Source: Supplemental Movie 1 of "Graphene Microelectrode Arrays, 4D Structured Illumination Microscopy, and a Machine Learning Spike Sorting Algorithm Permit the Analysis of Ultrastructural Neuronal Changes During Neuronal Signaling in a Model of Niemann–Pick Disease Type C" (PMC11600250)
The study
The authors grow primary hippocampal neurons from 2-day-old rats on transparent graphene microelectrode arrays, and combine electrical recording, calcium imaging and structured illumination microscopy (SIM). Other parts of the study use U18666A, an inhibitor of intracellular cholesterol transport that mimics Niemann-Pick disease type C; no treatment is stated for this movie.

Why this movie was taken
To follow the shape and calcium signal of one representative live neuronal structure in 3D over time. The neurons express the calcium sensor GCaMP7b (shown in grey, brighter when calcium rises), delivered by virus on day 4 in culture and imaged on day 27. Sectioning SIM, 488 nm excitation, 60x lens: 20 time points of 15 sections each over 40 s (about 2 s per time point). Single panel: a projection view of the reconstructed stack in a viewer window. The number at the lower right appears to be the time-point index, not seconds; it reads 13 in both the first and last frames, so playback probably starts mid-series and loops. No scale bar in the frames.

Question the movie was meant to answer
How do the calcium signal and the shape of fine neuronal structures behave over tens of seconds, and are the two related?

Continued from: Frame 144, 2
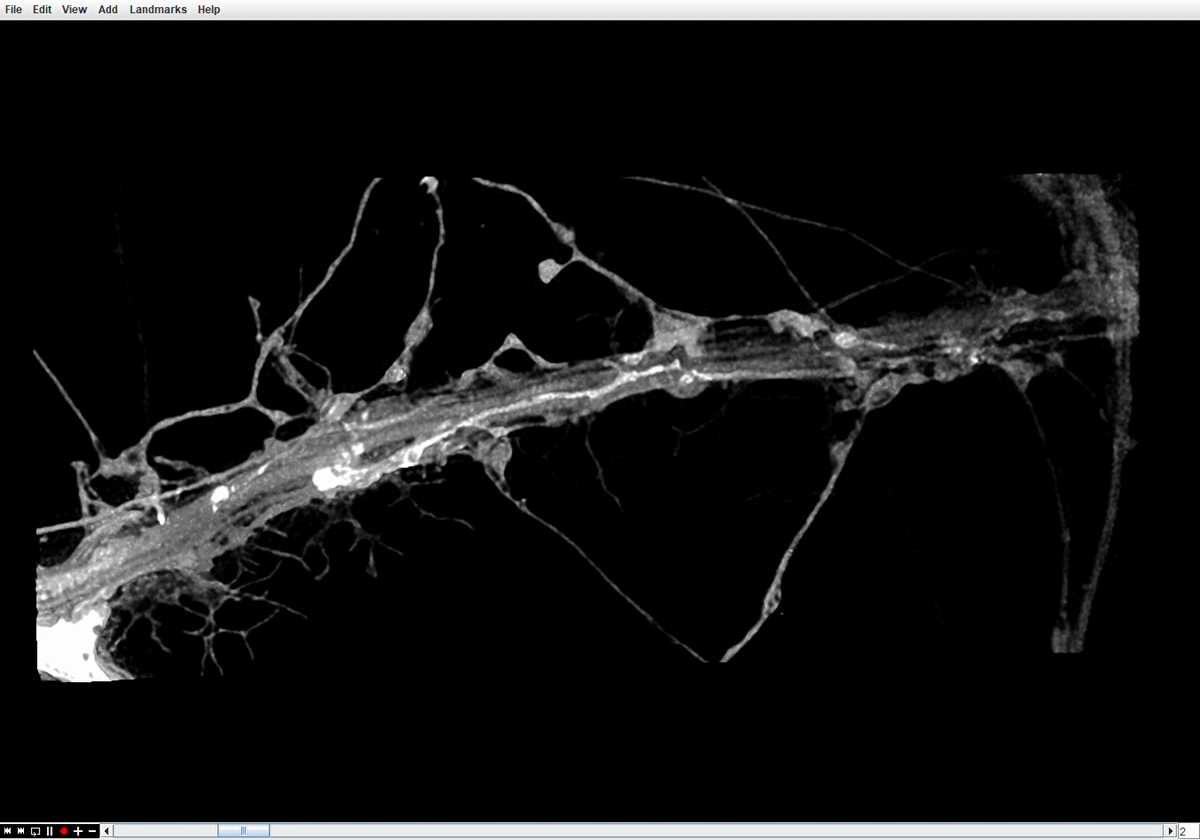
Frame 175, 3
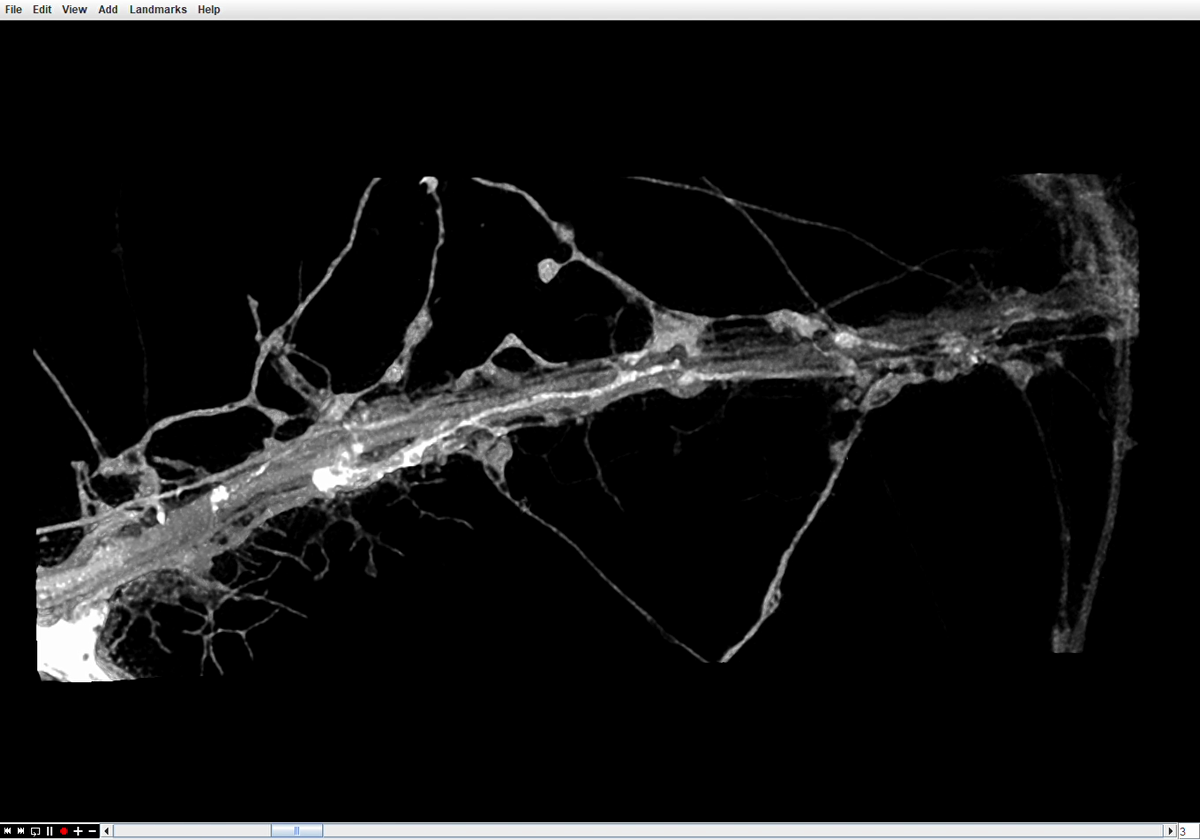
The fine processes beside the presumed soma alternate in brightness at the start of the recording, while the bundle shows no large calcium transient. Playback reaches 0 and then turns forward, so only 1 and 0 are new and the return to 3 is a replay; all 20 time points, about 40 s, have now been seen. In real time the forked processes are about 45% brighter at 1 than at 0, dimmer at 2 and partly brighter at 3, while the shaft changes by only a few percent. Brief calcium bursts confined to a fine arbor could do this. However, separate filaments farther along the bundle alternate in step, so a shift in focal plane relative to low-lying processes is at least as likely.

On the thin lower branch, specks lie a little way out at 0 and 1 and at the base at 2 and 3, as if the object moved inward before pausing.

At 1, a short row of bright dots appears along the far lower edge of the bundle. Replicas of a passing organelle or brief calcium entry at varicosities could produce it; one time point cannot decide.

The forked processes keep their tips, so these brightness changes have no clear counterpart in branching.

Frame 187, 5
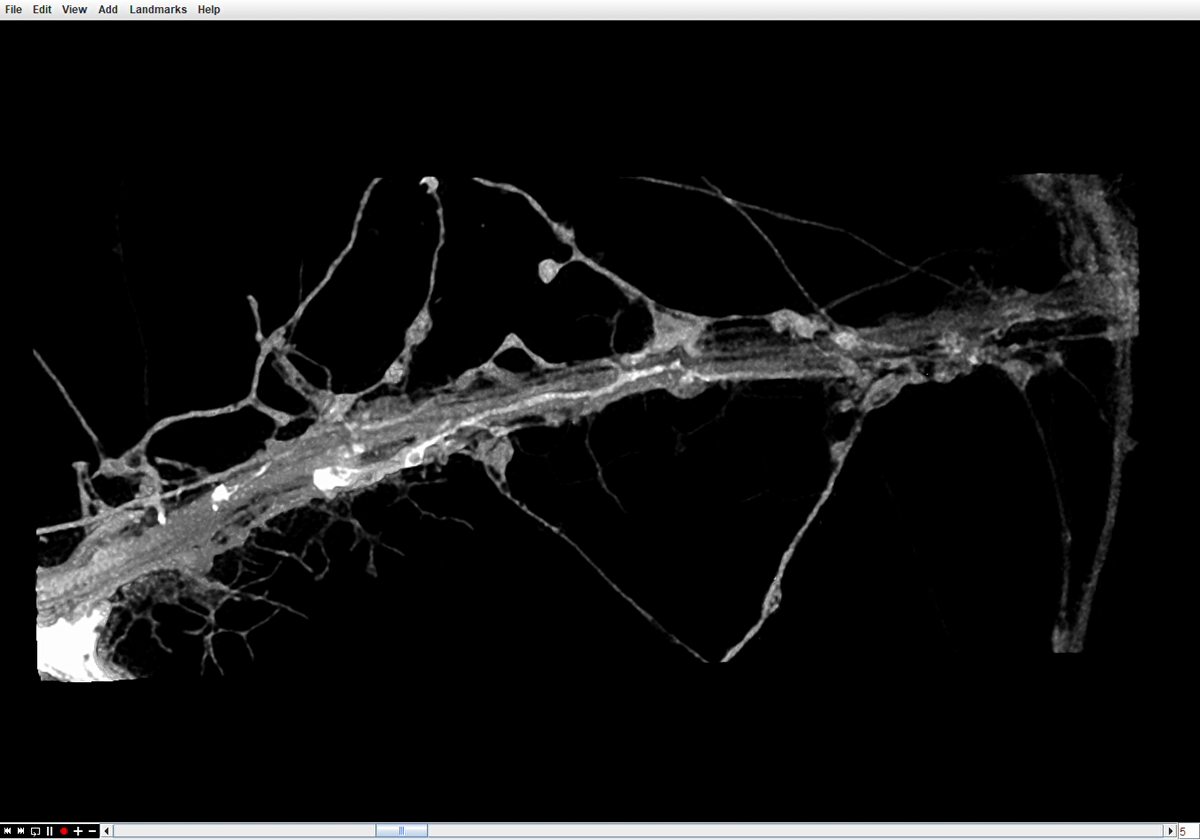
The object on the thin lower branch moves outward from its base, now seen in true time order. Replica specks lie at the base at 3, about a fifth of the way along the visible branch at 4, and a little farther at 5, consistent with an organelle set moving by motors.

The neurites dim together while this happens. GCaMP7b in the strand along the bundle's lower edge falls mostly from 3 to 4 and barely more by 5, and the shaft, looping side branch and forked processes dim too. Pumps, exchangers and the ER could produce such a decline after weak activity, but a fall shared by so many processes also fits a focus, illumination or reconstruction shift. These are repeated time points, so they add no independent event. The alternation of the early volumes does not continue, because 5 does not return to the look of 3.

As the strand dims, a dark-centred ring becomes clear within it. A similar ring showed at 2, so it is probably a lasting vacuole or organelle that excludes the sensor and is hidden when the strand saturates. The forked processes keep their branches and tips, so the dimming has no visible counterpart in branching.

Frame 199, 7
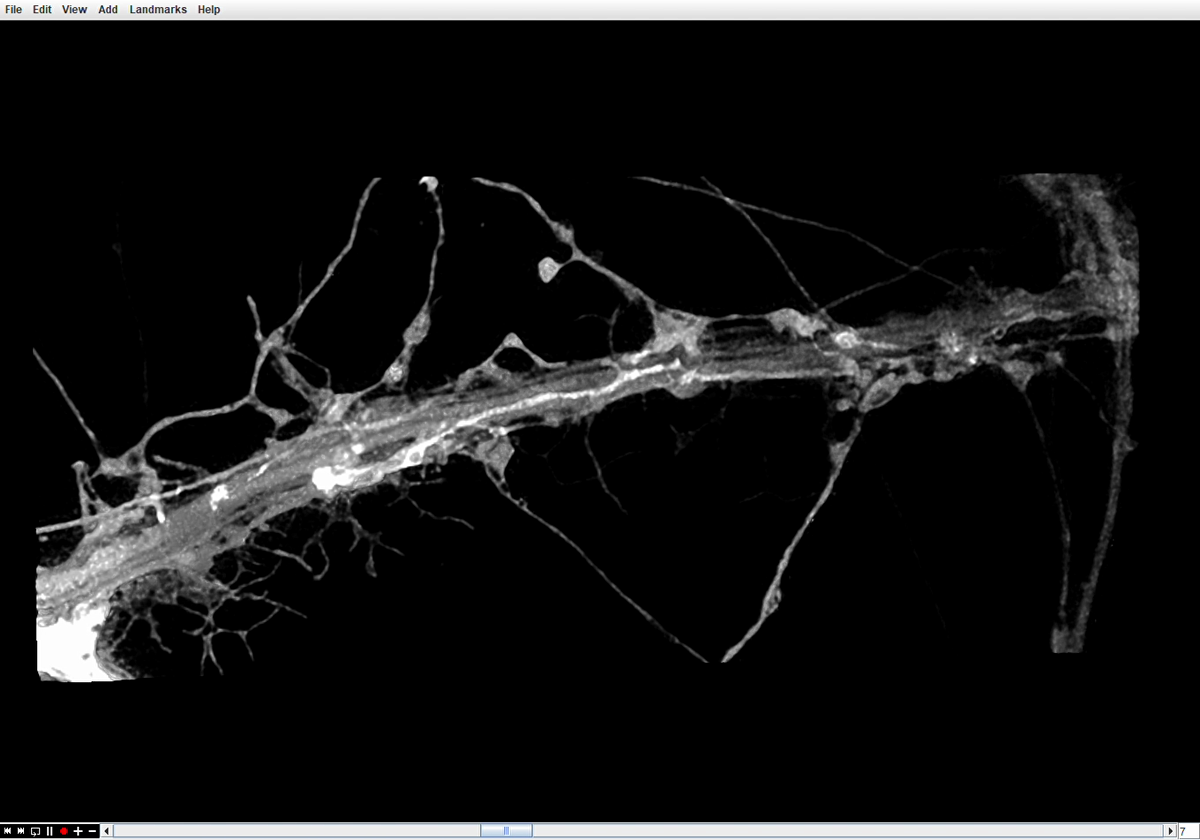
The object on the thin lower branch is back at its base at 6 and stays there at 7, after lying farther out at 5. A reversal to inward transport would fit, although a second object cannot be excluded.

The bundle may take up a little calcium between 6 and 7: GCaMP7b rises about 5% in the strand and shaft in that single 2 s step, after little change from 5 to 6. The forked processes rise more, about 20%. Weak synchronous input could do this, but it is the same step described during reverse playback, so it is not independent evidence.

The smaller compact spot on the shaft does the opposite, breaking into less saturated patches by 7, while the looping side branch hardly changes. Calcium alone would not readily explain this combination, so a focus or reconstruction difference is at least as likely.

The dark-centred ring in the strand remains recognisable, supporting a lasting organelle or vacuole. The forked processes keep their branches and tips, so any calcium change has no visible counterpart in branching.

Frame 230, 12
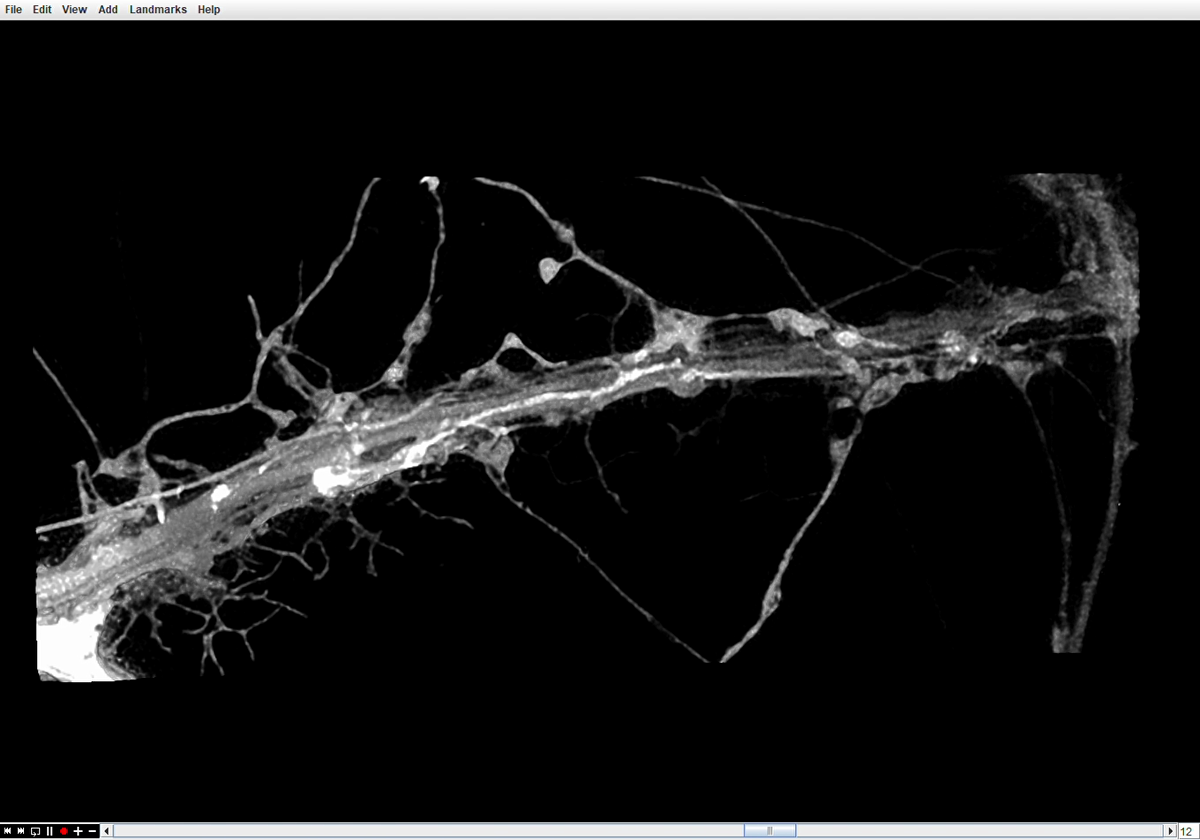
The object on the thin lower branch leaves its base and runs outward: it stays there at 7 and 8, then lies farther along in every volume from 9 to 12, more than a third of the way along the visible branch. Sustained directed movement over about 8 s favours motor-driven cargo. Swelling of the neurite around it is plausible, but the replica specks made by motion hide its true size.

The neurites along the bundle's lower edge settle slightly brighter in GCaMP7b, mainly from 9 to 10, and remain so to 12. Patches beside the large compact spot and the shaft near the presumed soma rise too, while the forked processes and several side branches dim between 9 and 10. Separate calcium regulation could do this; a lasting focus shift between neurites at different heights explains the opposite signs as well. The strand's ring is mostly obscured by saturation, consistent with a lasting structure masked by glare.

Shape is not completely still. The forked tips hold, but a knob grows from the triangular side-branch swelling around 10 and a rounded bud enlarges on the lower bundle edge. They could be spine-like or filopodial protrusions driven by actin; no calcium change is clearly tied to either.

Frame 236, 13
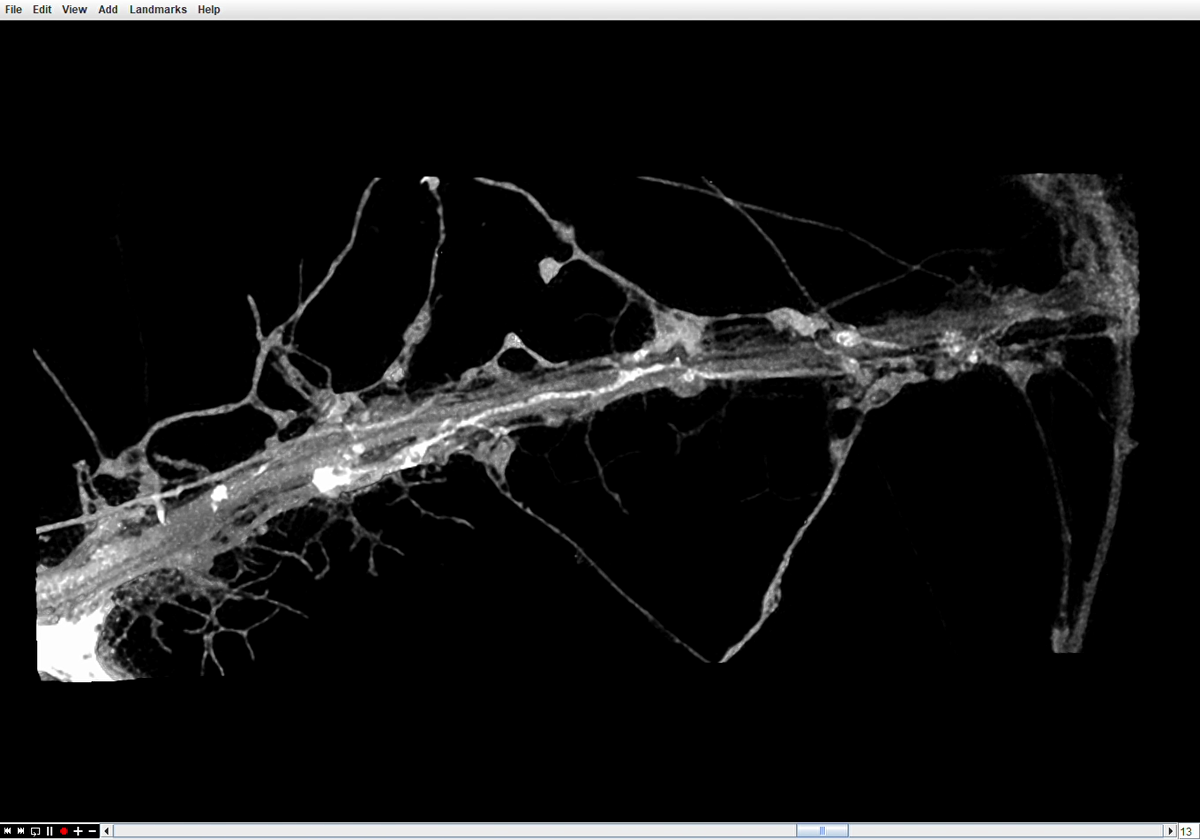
The neurites along the bundle's lower edge slip slightly back in GCaMP7b brightness at 13: the strand beyond the large compact spot is less saturated, the patches beside that spot fade by a few percent, and the shaft and thin upper strand near the presumed soma dim too. Clearance of a small calcium load could do this within 2 s. The fine forked processes keep their brightness, which argues against a general loss of signal, but one step of this size is within the usual flicker between volumes and is a replayed time point.

The object on the thin lower branch makes no net progress from 12 to 13, its specks still beside the neurite, so its outward run has paused. Cargo detaching from its motor or meeting an obstacle could stall this way.

The forked processes keep their tips, while the knob on the triangular side-branch swelling is again slightly larger. With playback back at its starting volume, the neurites have shown weak brightness changes of uncertain origin, one travelling object and small membrane changes. Nothing yet links calcium to either kind of movement.

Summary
Several neurites in this mature hippocampal network run together as a bundle that probably joins a cell body, with thin branches crossing to neighbouring bundles. Firing and synaptic input admit calcium; pumps, exchangers and stores clear it. GCaMP7b reports the balance, although sensor content and thickness also set brightness. Playback runs forward from 13 to 19, back to 0, then forward to 13, so the 20 unique volumes (about 40 s) are partly repeated.

The clearest event is transport. On the thin lower branch an object lingers near the base early on, appears farther out at 4 and 5, is at the base again from 6 to 8, then travels outward from 9 to 18 (about 18 s, 40% of the visible branch), pausing between about 12 and 16. No large calcium transient spreads along the bundle. Its signal falls a few percent from 3 to 4, rises about 5% from 6 to 7 and drifts upward overall; the far end rises about 40% over the recording, while the looping side branch and varicosities stay flat. The forked processes vary more (about 45% from 0 to 1). Focus or axial drift could explain much of this. Branching and tips hold, but a knob, a bud and a veil-like sheet change shape.

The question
The movie answers partly. On shape, the overall layout is stable, while local change is clear: a knob emerges on a side-branch swelling around 10 and grows to about 16, a bud strengthens on the bundle's lower edge from about 7 to 13, and the sheet beside the soma fills a gap by 8 to 10 and withdraws by 17. On calcium, the answer is weak: the changes are small or shared by unconnected fine processes, and saturation hides the presumed soma. Whether the two are related is not answered. No shape change follows a convincing local calcium event, no calcium-insensitive reference is shown, and no stimulus or silencing is stated.

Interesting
First, the travelling object probably is motor-driven cargo, such as a mitochondrion or endosome, that stops and may reverse. In other hippocampal axons mitochondria move at 0.1 to 1.4 µm/s (PMC4865487); without a scale bar the speed here cannot be compared. The specks beside the branch are probably motion replicas (PMC10890859). Confidence is high for directed movement after 9, moderate for transport, low for identity and for the early excursion being the same object. Faster imaging with organelle markers and a microtubule blocker would test it.

Second, the knob, bud and sheet may be actin-driven protrusion and retraction, perhaps spine-like or filopodial. Confidence is moderate that membrane moved, low about identity. Membrane and actin markers, a calcium-insensitive fluorophore and an actin inhibitor would separate growth from brightening.

Third, dark-centred rings within the lower strand (2, 4 to 7, 9) suggest vacuoles or organelles excluding the sensor. Confidence is moderate that a lasting structure exists, low about its identity. Unsaturated imaging with lysosome and mitochondria markers would test it, and comparison with U18666A could link it to cholesterol storage.

Fourth, unconnected fine processes brighten together at 1 and from 7 to 8 while the bundle changes much less. Synchronous bursts or shifts of focal plane could do this. Confidence in calcium is low; a reference fluorophore and tetrodotoxin would separate them.

